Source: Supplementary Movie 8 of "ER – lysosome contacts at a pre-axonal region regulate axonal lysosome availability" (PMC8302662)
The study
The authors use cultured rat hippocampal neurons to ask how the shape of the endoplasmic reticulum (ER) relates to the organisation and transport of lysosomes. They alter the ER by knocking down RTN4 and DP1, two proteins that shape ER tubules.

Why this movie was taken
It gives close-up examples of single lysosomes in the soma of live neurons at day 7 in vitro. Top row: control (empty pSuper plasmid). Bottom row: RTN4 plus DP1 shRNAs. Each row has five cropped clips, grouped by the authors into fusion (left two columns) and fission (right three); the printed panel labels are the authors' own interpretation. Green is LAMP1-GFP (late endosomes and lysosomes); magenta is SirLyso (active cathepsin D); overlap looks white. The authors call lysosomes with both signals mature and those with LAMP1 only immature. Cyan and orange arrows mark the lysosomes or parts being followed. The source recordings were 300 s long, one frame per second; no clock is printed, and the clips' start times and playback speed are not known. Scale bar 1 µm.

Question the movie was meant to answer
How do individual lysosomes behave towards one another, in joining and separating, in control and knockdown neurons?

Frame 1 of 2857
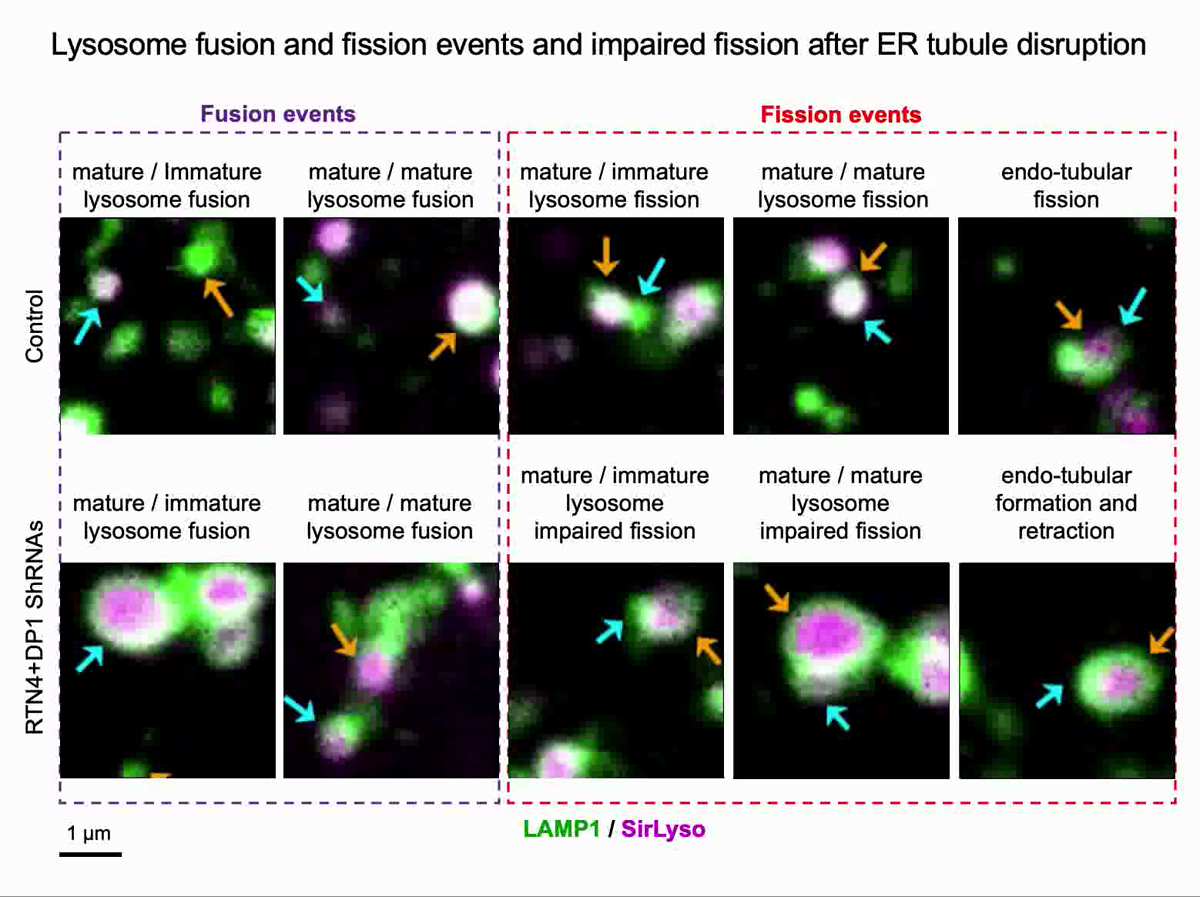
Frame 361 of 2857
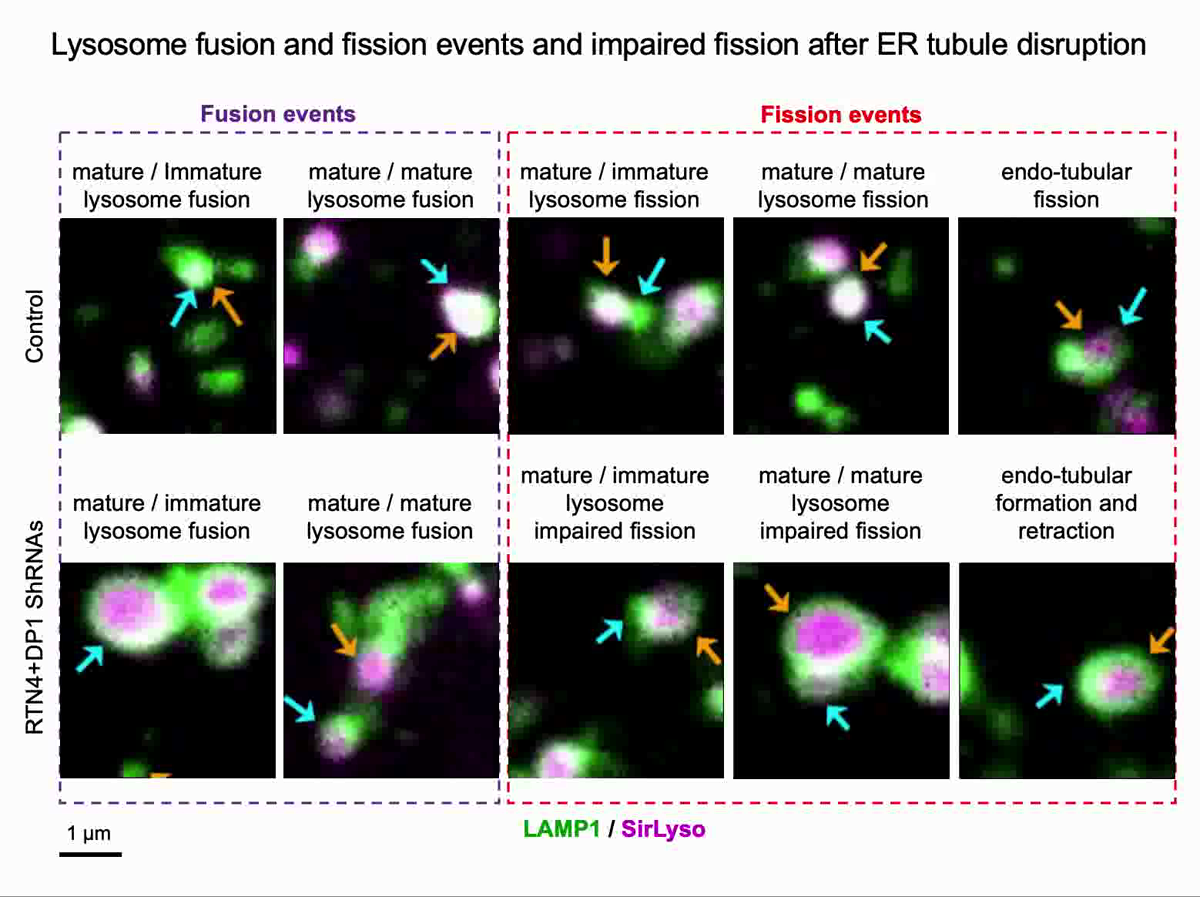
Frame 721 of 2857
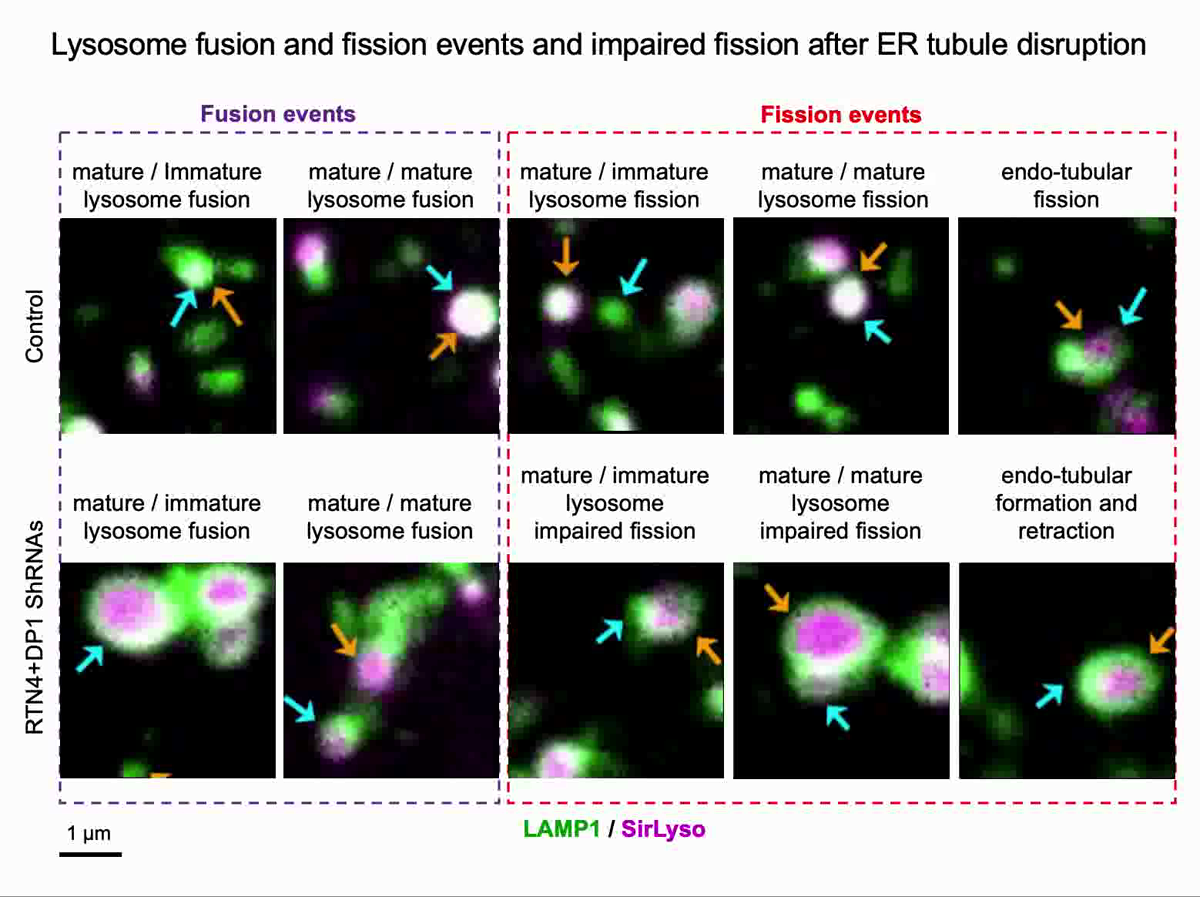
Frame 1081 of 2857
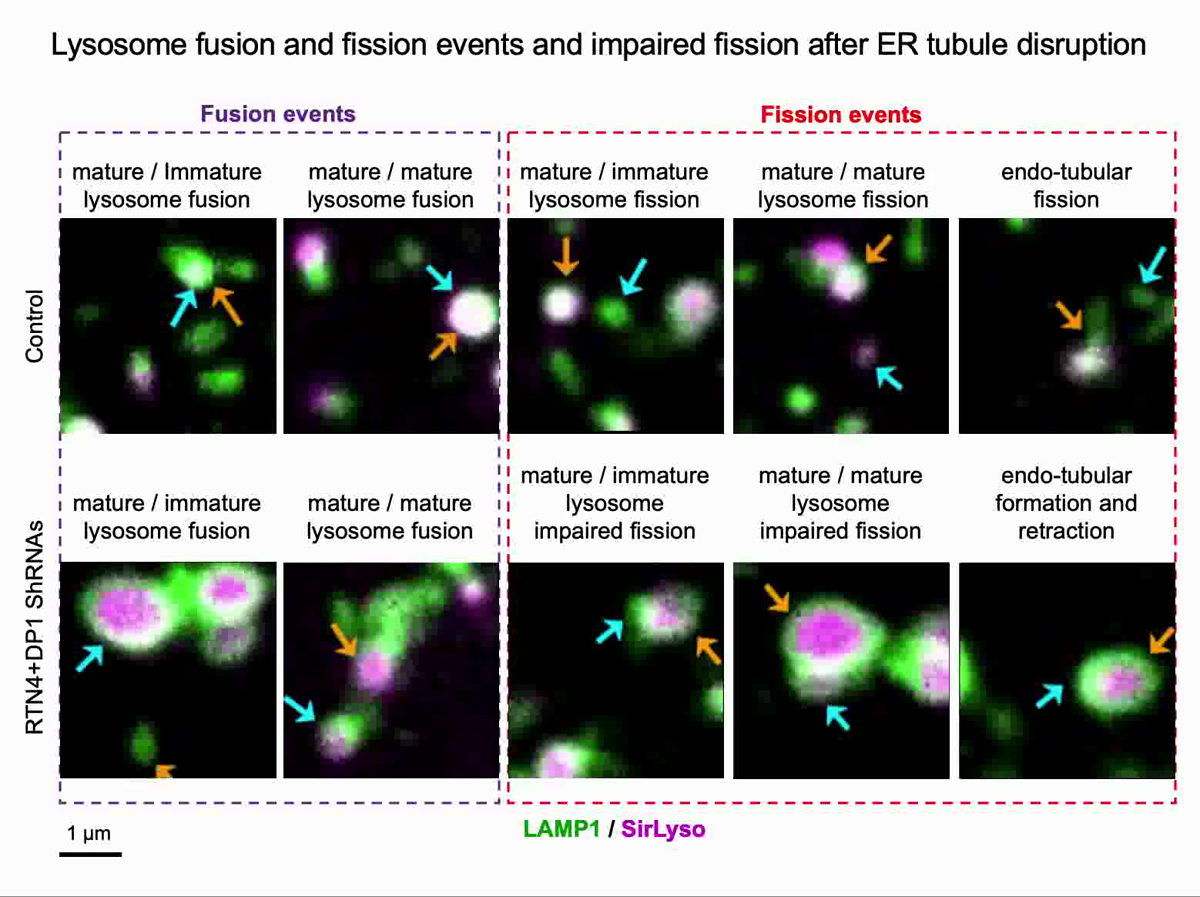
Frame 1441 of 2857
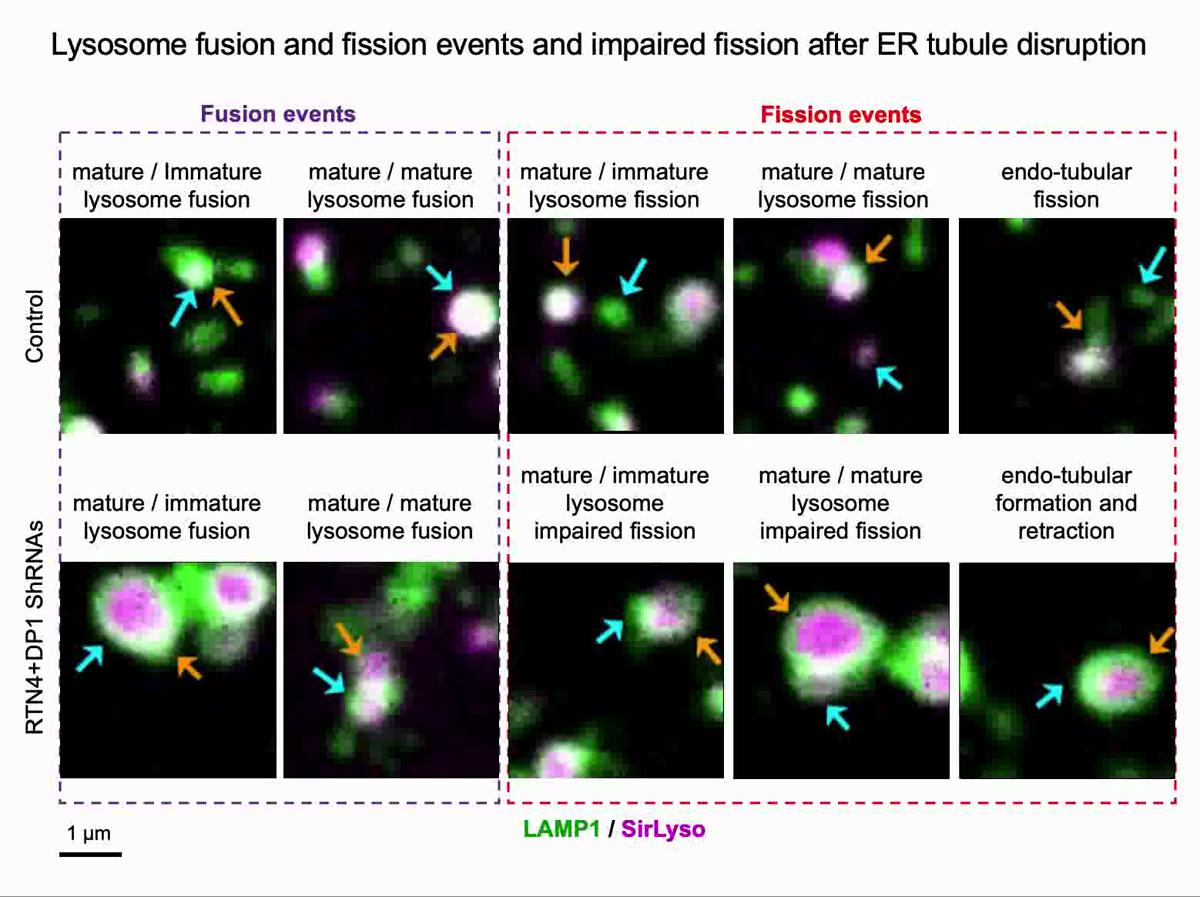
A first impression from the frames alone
The shed bud may be anchored to a second lysosome by a faint LAMP1 arc. Seen: a weak LAMP1 haze already lies between the bud and the other lysosome at the start. It persists on that side while the cathepsin-rich body moves away, and the bud stops instead of following. Inference: the bud could be held from behind, so that separation is a tug-of-war or a handover of LAMP1 membrane between two lysosomes. Earlier notes left open what held the bud. The arc could also be an unrelated organelle out of focus.

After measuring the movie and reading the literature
Faint haze near a lysosome bud, no proven anchor
In one fission clip a dim patch of lysosome-membrane label lies between a newly separated bud and a second lysosome, but the bud travelled half a micrometre while the patch barely moved, so nothing shows that the patch holds the bud.

The anchor idea cannot be tested directly here: no laser cut, depth information, ER or microtubule label exists for this clip. It rests on one event.

What is seen: with the green channel stretched, a dim patch lies below and between the bud and the large double-positive lysosome in every frame. It is also in the Fig. 4c stills, unremarked. It is mostly LAMP1, broad rather than strand-like, and stays by the large lysosome.

The described behaviour is half right. The bud does not simply stop. It moves with its parent for about 0.5 um, and only at frames 591-631 does the parent leave it behind. It then drifts 0.3 um back towards the haze and out again by 0.24 um. The rebound favours an elastic link, but one reversed excursion is also what a loose vesicle would do.

The haze does not behave as an anchor. It scarcely moves while the bud is carried off. Straight-line signal between them falls from 59 to 3-11 at frames 531-551, before separation, when a taut link should be plainest. A visible LAMP1 tubule in another clip stays at 75 or more on a similar brightness measure, and reads 0 after retraction. The haze does not brighten later, so handover is unsupported.

Evidence against my reading: a curved path never drops below 17. Directions turned away from the haze are often completely black while the haze direction is not, and late signal exceeds the bud's own blur. A thin, slack or unlabelled tether therefore remains possible. The first reader's refutation, a gap throughout, is not met; independent movement is met in part.

Is such a bridge special? In Movie 7, 69 of 71 control and 50 of 57 knockdown puncta with a mature neighbour have continuous dim LAMP1 to it, from one neuron per condition. A rotated-direction control gives 67% in control and 35% in knockdown, against 139 of 155 and 86 of 122 towards the neighbour. So apparent continuity is common, but not wholly explained by random crowding; neighbour blur was not separated. Here, 1 of 3 control fission clips has the haze from the start; the mature/mature daughter leaves into black.

The paper treats the event as ordinary budding; Figs 3, 4 and 7 mark no such anchor. The nearest opened paper, PMC9437119, describes lysosome tethers that release without fusion, not anchored fission. A blurred neighbouring LAMP1 structure is most likely, about 70%, by inference. Low interest.

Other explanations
Anchor or tether to the second lysosome, about 10%: supported by persistence of the haze, the curved-path signal and the 0.3 um rebound; against it, the bud had moved 0.5 um with no matching haze movement and left again by 0.24 um. A slack or unlabelled link is not excluded. Handover of LAMP1 membrane, about 3%: no haze gain measured; a LAMP1 knob on the large lysosome at frames 541-551 is separate and brief. Bud held by ER, microtubules or crowded cytoplasm, about 15%: may coexist with a bystander haze; unlabelled, untested. Compression or display artefact alone, about 2%: the haze is also in Fig. 4c stills.

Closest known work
Nearest opened: PMC9437119: lysosome-lysosome tethers in HeLa last about 62 s and mostly untether without fusing. Same: two lysosomes staying close. Differs: no fission, no bud held during it. What would be new is an anchor that helps complete fission, which this clip does not show. PMC12459091 (opened): tubules of damaged lysosomes split into vesicles that contact healthy lysosomes, with opposing motors; those tubules lack lysosomal membrane markers. PMC8186482 (opened): ~25 nm filament tethers by electron microscopy, below this resolution. PMC5026700 (abstract opening only): kissing, fusion and re-formation.

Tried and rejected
Template search in Movie 7: no convincing match, no positive control. Unlinked blurred-spot fit: mid-line residual -21 to +14, fit error 9-23, widths at bounds, so it supports neither side. First path-based positive control failed through arrow masks and tip choice; replaced by column maxima, which worked. First Movie 7 base rate used a wrong pixel size, redone. My first claim that crowding alone explains the link was weakened by the rotated-direction control.

